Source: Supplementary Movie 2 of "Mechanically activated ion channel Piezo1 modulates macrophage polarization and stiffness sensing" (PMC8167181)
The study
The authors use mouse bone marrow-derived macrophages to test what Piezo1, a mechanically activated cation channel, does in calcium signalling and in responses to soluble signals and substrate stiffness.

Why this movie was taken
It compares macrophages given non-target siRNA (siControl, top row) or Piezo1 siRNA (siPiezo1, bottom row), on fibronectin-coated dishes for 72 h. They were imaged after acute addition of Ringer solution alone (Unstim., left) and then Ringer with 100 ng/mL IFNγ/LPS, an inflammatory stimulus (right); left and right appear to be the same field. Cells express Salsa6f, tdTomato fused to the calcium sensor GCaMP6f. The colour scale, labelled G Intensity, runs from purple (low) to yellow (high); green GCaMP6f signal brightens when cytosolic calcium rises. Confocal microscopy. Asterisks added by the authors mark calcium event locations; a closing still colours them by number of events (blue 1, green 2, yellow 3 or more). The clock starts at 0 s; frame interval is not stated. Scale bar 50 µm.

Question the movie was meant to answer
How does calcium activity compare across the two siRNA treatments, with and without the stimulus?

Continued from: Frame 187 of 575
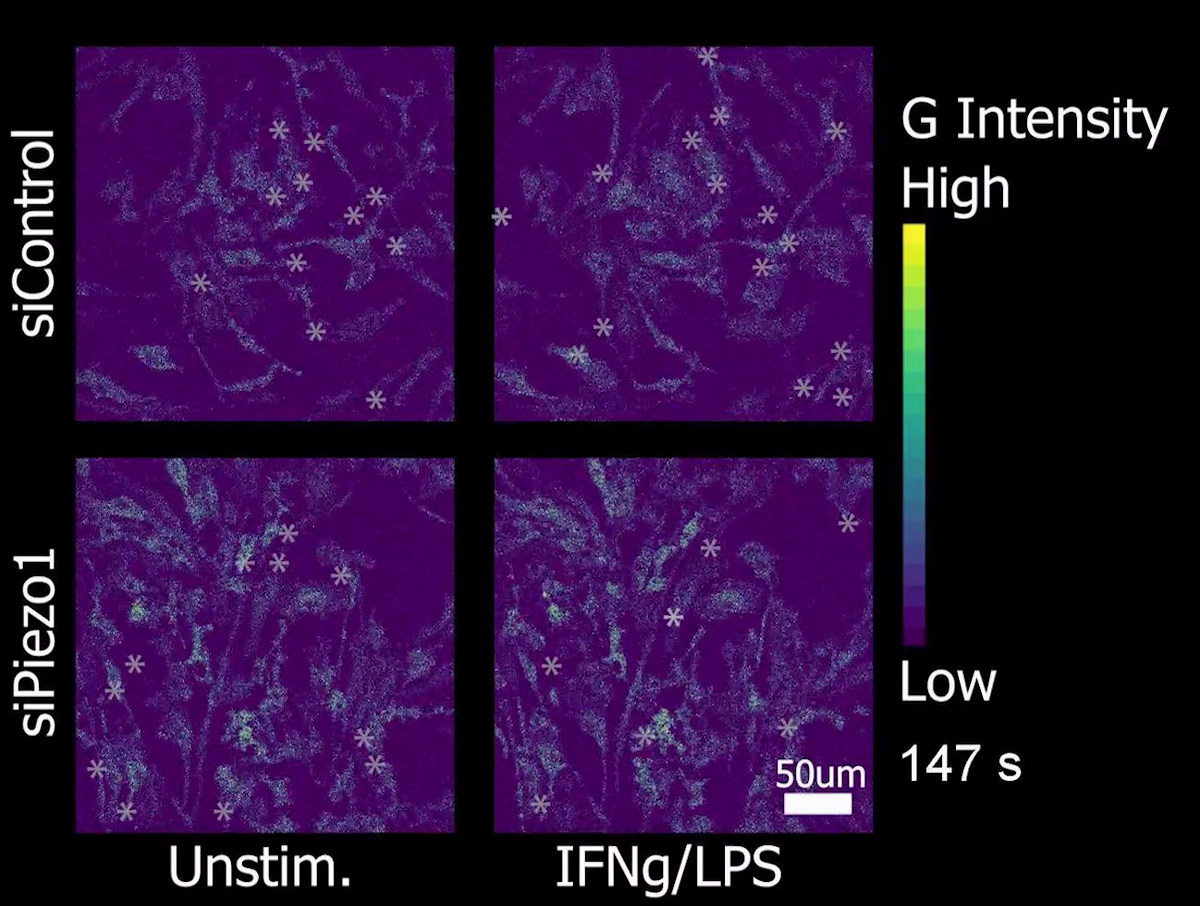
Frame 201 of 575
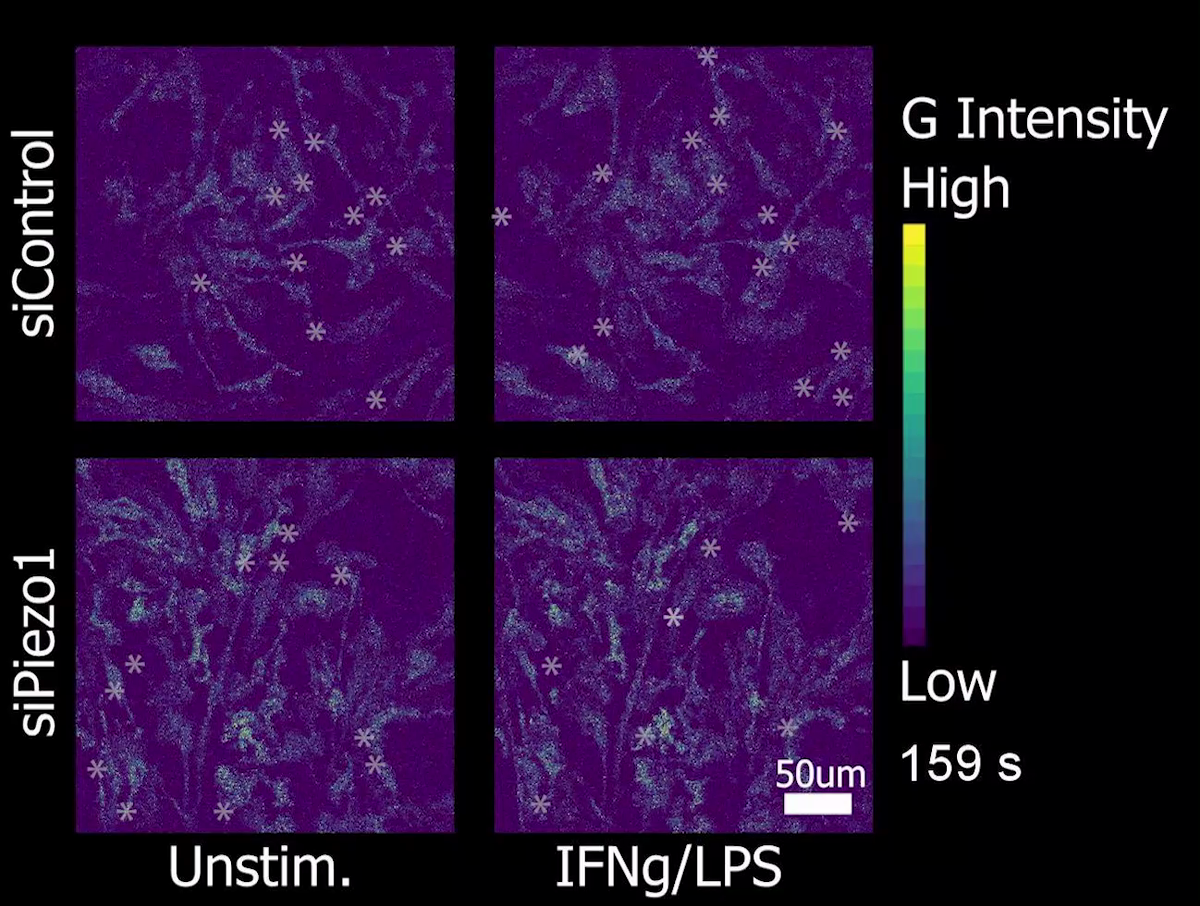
A siControl macrophage given IFNγ/LPS fires another small calcium event. GCaMP6f rises in a short, narrow stretch of the cell between neighbouring scored sites from about 150 s, is highest at 153 to 154 s and fades to near baseline by 157 to 158 s. This rise is lower and slower than the sharp one at 127 s, with a plateau of several seconds, so entry or release probably continues for longer while the pumps work against it. It stays within the narrow stretch and nearby cells do not follow, which again points to a trigger inside one cell. Piezo1 opening under local tension could supply the calcium, as could IP3-receptor release.

The other conditions stay at rest, including the bright siPiezo1 clusters; the coarser grain at 159 s affects whole fields and is not calcium. Stimulated siControl cells have so far fired most often, but siPiezo1 cells have also fired in Ringer and, more weakly, with stimulus, so knockdown reduces the activity at most.

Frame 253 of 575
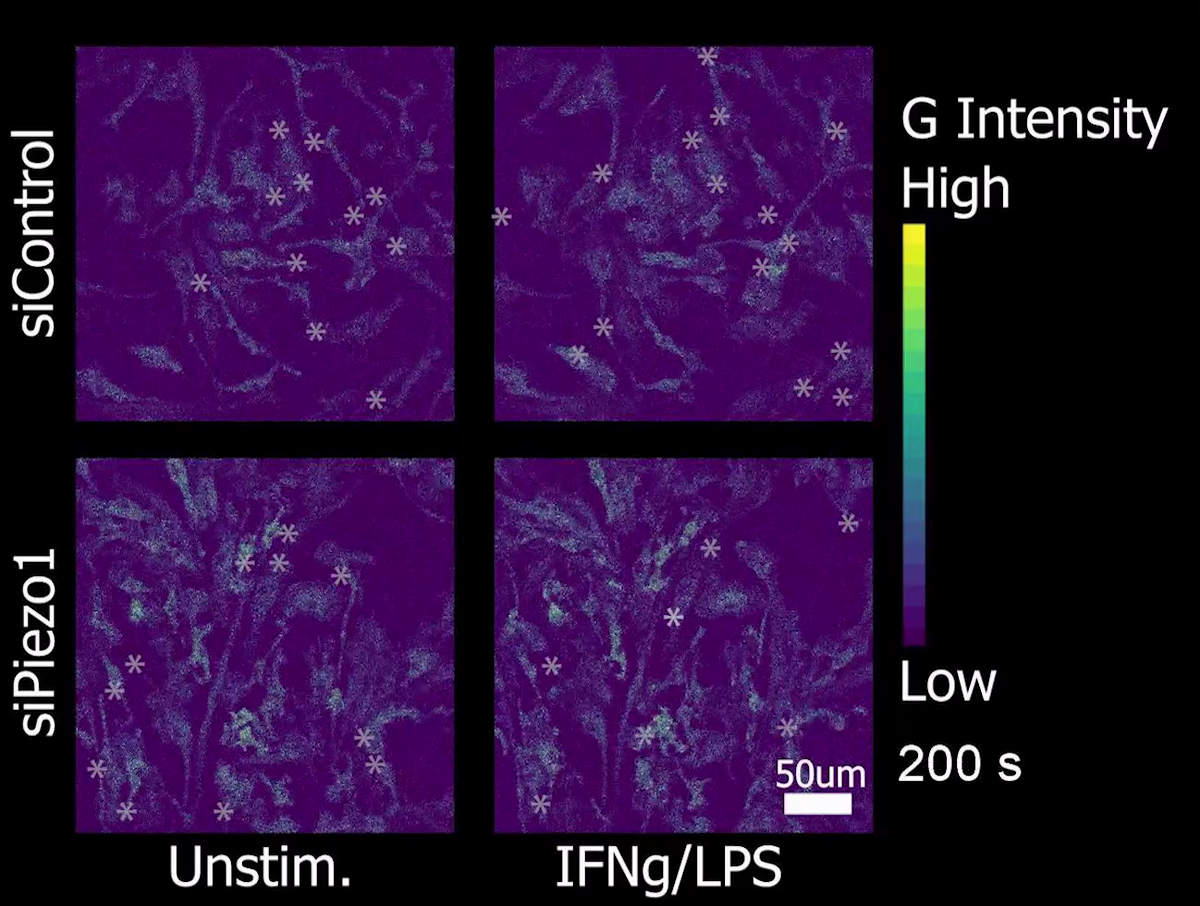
The repeatedly active siControl macrophage given IFNγ/LPS now fires its largest transient, the brightest so far. GCaMP6f at the spot that fired at 5, 17 and 78 s rises from 166 s, peaks at 168 s and is almost back by 172 s; the scored site 35 to 40 µm away brightens weakly near 171 s. The growing peaks, at irregular gaps of a minute or more, suggest a primed patch rather than a regular oscillator.

A second stimulated siControl cell raises calcium for longer. From about 190 s a patch of one broad cell, beside a pair of scored sites, stays above its surroundings through 200 s, so entry or release must continue against the pumps.

In Ringer, siPiezo1 cells also fire: slowly at one scored site around 171 s, briefly near 175 s in the process that fired at 73 s, and at a site beside it near 198 s. A stimulated siPiezo1 site that rose at 70 s flickers again near 200 s. Knocked-down cells can thus fire repeatedly, but their rises are smaller.

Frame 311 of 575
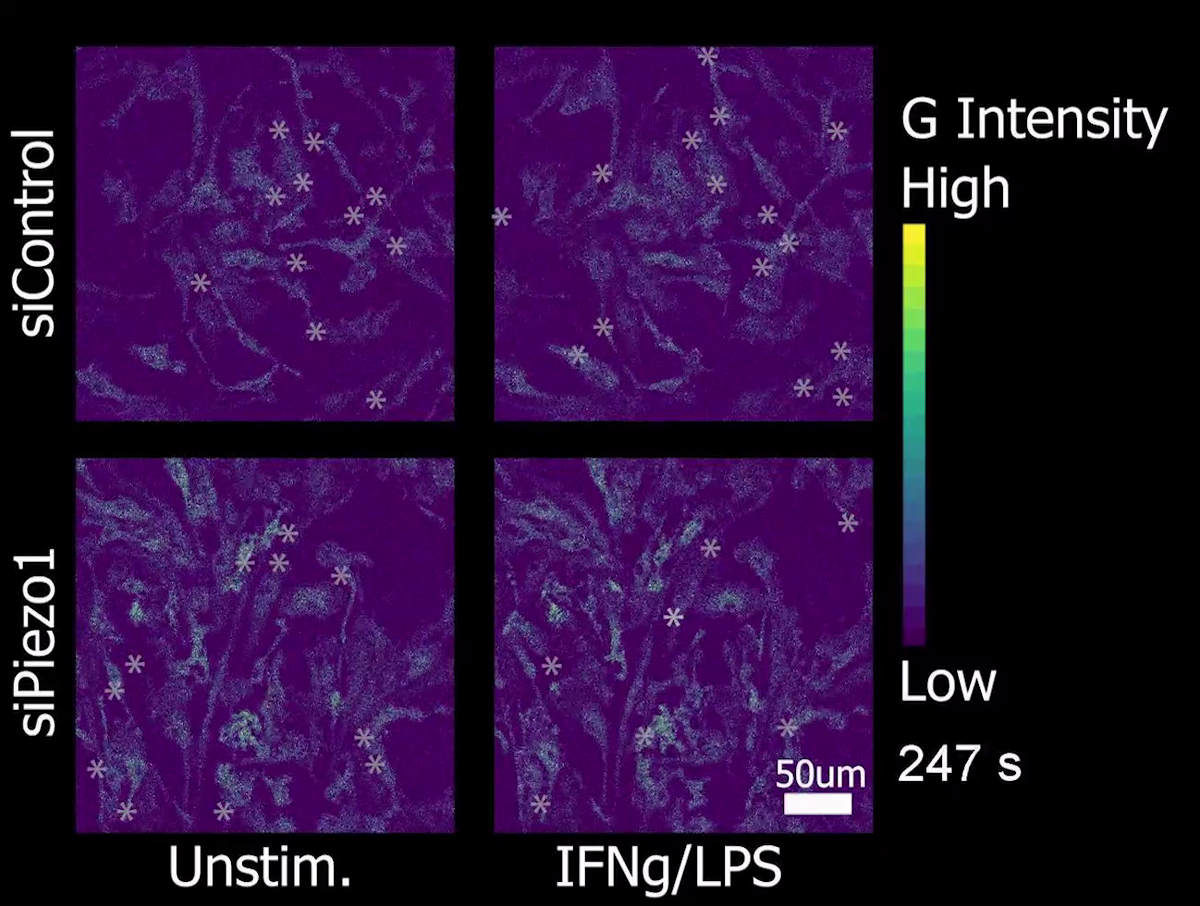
The siControl macrophage given IFNγ/LPS renews its local calcium rise before clearing it. The patch beside the paired scored sites, raised since about 190 s, surges again at 204 to 206 s and falls to the level of the surrounding cell by about 212 s. An elevation of some 20 s with a second surge fits repeated openings or releases at one spot, not a single brief one. It never fills the broad cell, so buffers and pumps keep it local.

In Ringer alone, a siControl cell brightens at a scored site for about 3 s at 215 s. It lies where the most active stimulated siControl cell sits in the matching field, so that cell is probably active without stimulus too. Two siPiezo1 cells in Ringer also fire: a thin stretch at 215 s, and at 230 s the process that fired at 73 and 175 s. Basal activity therefore continues with Piezo1 reduced, and can recur at one place. Stimulated siPiezo1 cells show no clear event here.

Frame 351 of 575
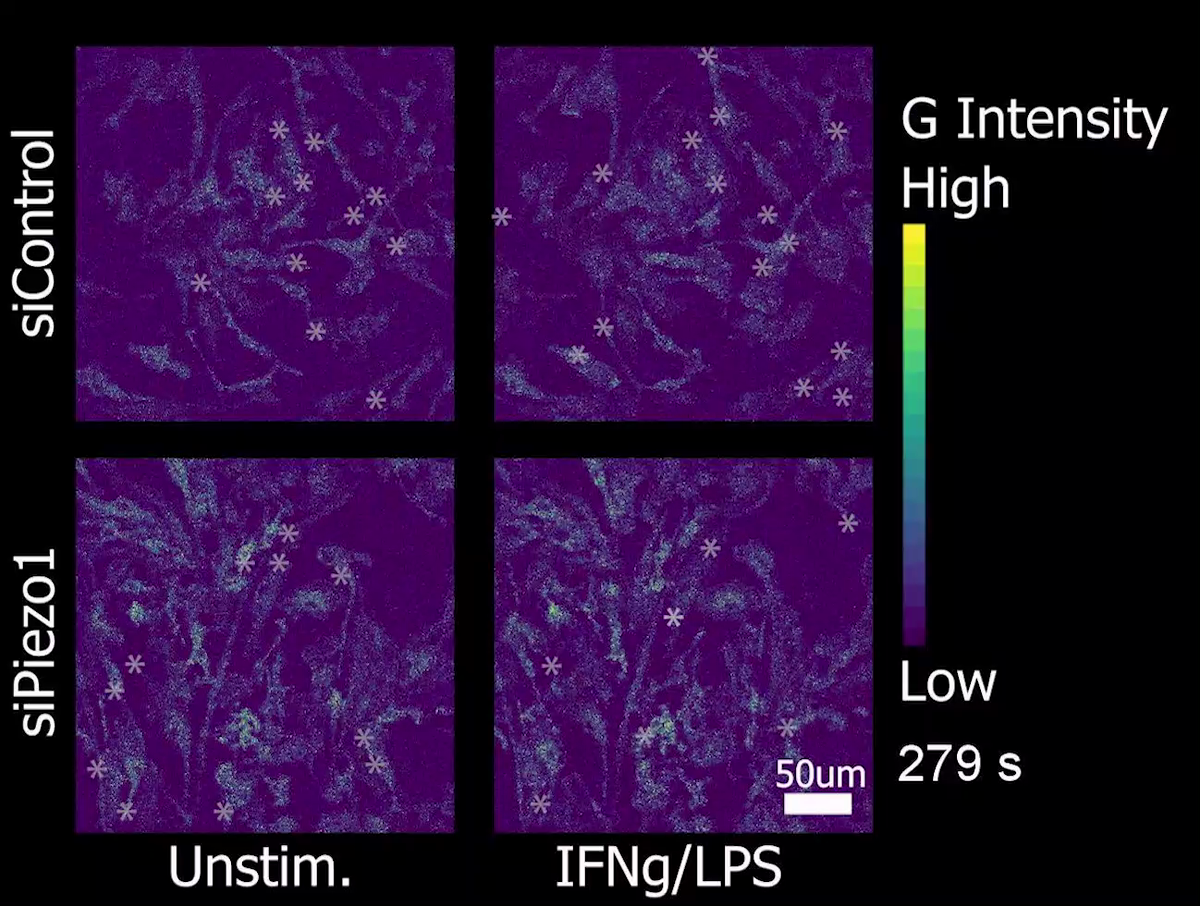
An unstimulated siControl macrophage fires a strong local calcium transient. GCaMP6f jumps at 262 s in a compact part of the cell at a scored site, peaks at 263 to 264 s and is nearly back by 268 s, over about 200 µm². Ringer alone is therefore enough for a siControl cell to fire strongly. Tension from its own pulling on fibronectin could briefly open Piezo1, though spontaneous release through IP3 receptors would look the same.

A siPiezo1 macrophage given IFNγ/LPS fires the clearest event yet in that condition, also at 263 s: a narrow cell beside a scored site brightens for about 2 s, less strongly. In Ringer, another siPiezo1 cell brightens at a scored site at 271 to 273 s. The bright cluster in the stimulated siPiezo1 field rises modestly at its scored site near 275 s, a probable event on a high and drifting baseline. Each rise stays local. Knockdown thus leaves cells able to fire in both conditions, but no siPiezo1 rise here matches the siControl peak.

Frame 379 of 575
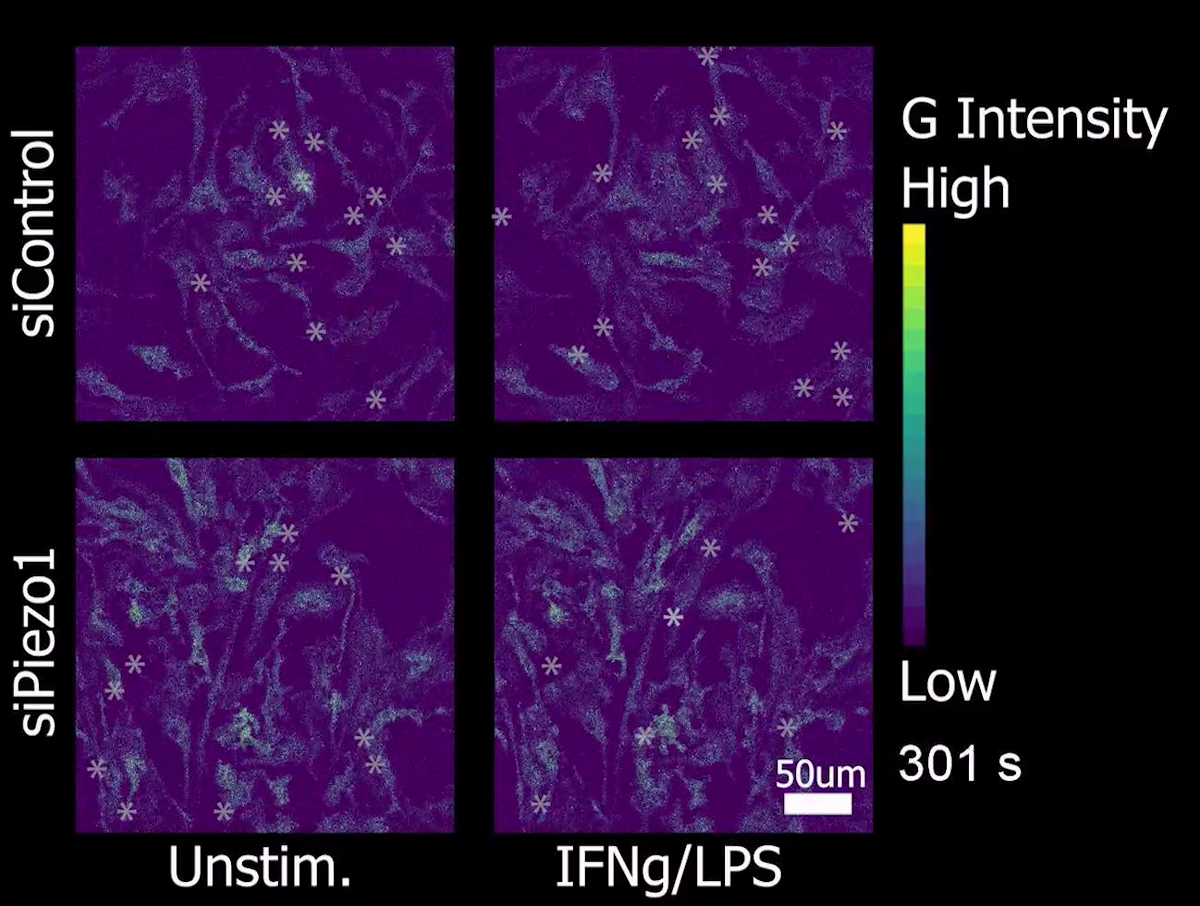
The unstimulated siControl macrophage that fired at 263 s fires again at the same place. Its GCaMP6f signal is at rest at 297 s, edges up at 299 to 300 s and stands well above its surroundings by 301 s, in the same compact part of the cell at a scored site. Calcium is therefore entering the cytosol faster than buffers and pumps can remove it. The slight ramp before the jump suggests a small local leak that reaches a threshold and recruits more openings, as IP3 receptors do in other cells when calcium sensitises them; a patch of Piezo1 under rising tension could also do this.

Adjacent cells stay level, again pointing to a trigger within one cell. A gap of nearly 40 s at one spot fits a primed site that recovers and fires again, perhaps as stores refill or channels leave inactivation. Stimulated cells of both siRNA treatments show no clear event in this interval, so activity is not confined to IFNγ/LPS.

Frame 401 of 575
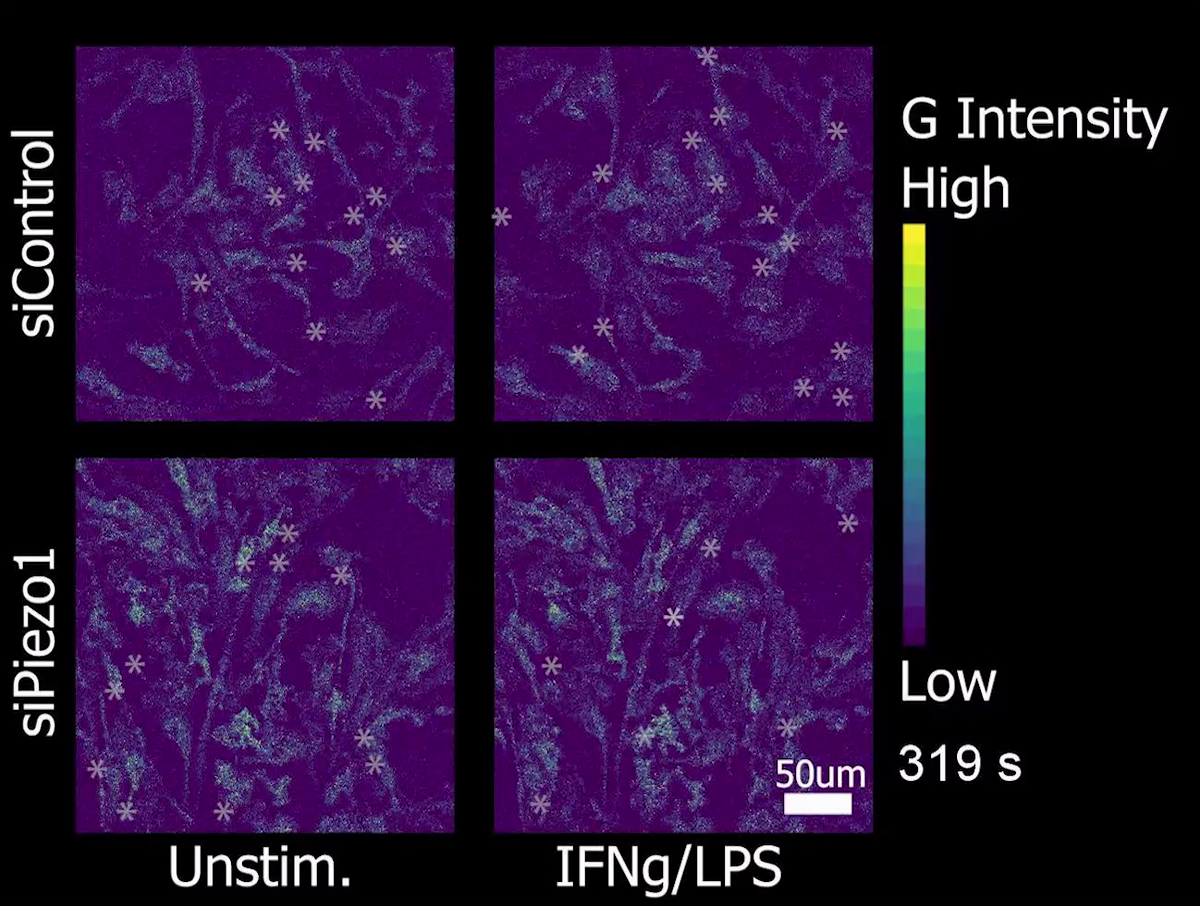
The unstimulated siControl macrophage clears its calcium within seconds. GCaMP6f, highest at 301 s, has fallen to about half by 304 s and nearly matches its surroundings by 307 s. As it falls, a scored spot about 40 µm away, apparently at the other end of the same long cell, brightens weakly at 303 to 305 s and again at 310 to 312 s, without the stretch between lighting up. A second messenger or pull passing along the cell could link the two ends, but separate local triggers are possible. Another unstimulated siControl site flashes for about a second at 309 s.

With IFNγ/LPS, a thin siControl process beside a scored site brightens at 307 s and is back by 310 s. In so thin a process a brief Piezo1 opening could raise calcium noticeably, though a small IP3-receptor release remains possible. The most active stimulated siControl cell also shows two weak rises, near 303 and 313 s. The siPiezo1 macrophages show no clear transient here, but their earlier events show that knockdown does not silence them.

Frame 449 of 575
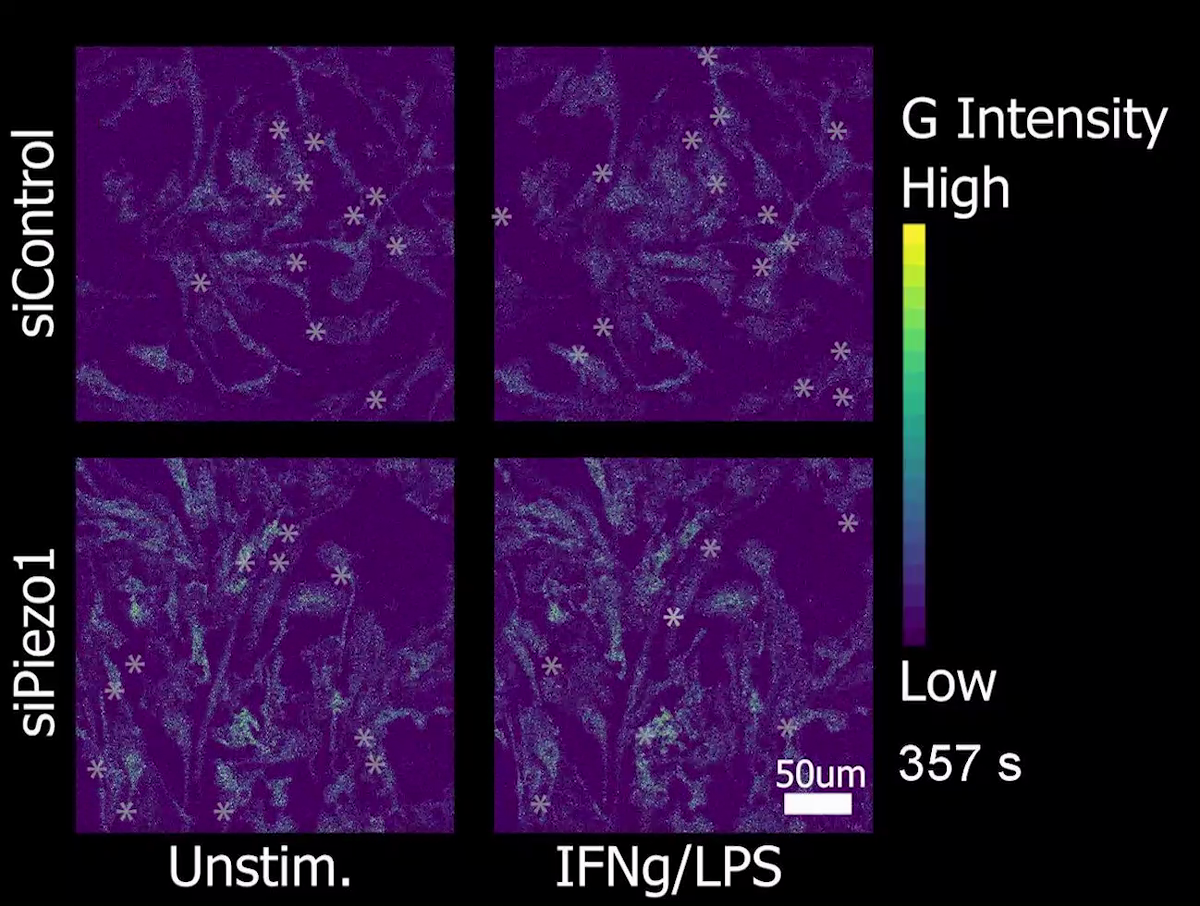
The macrophages are quieter from 319 to 357 s, and the clearest events are in siPiezo1 cells. With IFNγ/LPS, the siPiezo1 cell that fired at 263 s fires again at the same scored site at 319 to 321 s, more weakly. In Ringer, a siPiezo1 cell shows a small rise near 326 s close to a group of scored sites. Both last only a second or two and stay local, so the calcium is removed before it can spread.

No siControl cell shows a clear transient in either condition; the active ones recover from their firing near 301 to 313 s and stay quiet. Cells that fire repeatedly can thus be silent for long stretches, which suggests that the trigger, whether local tension on Piezo1 or release through IP3 receptors, comes at irregular intervals. A lull in siControl while siPiezo1 cells fire also shows why only totals over the whole recording can compare treatments. The bright siPiezo1 clusters keep their level.

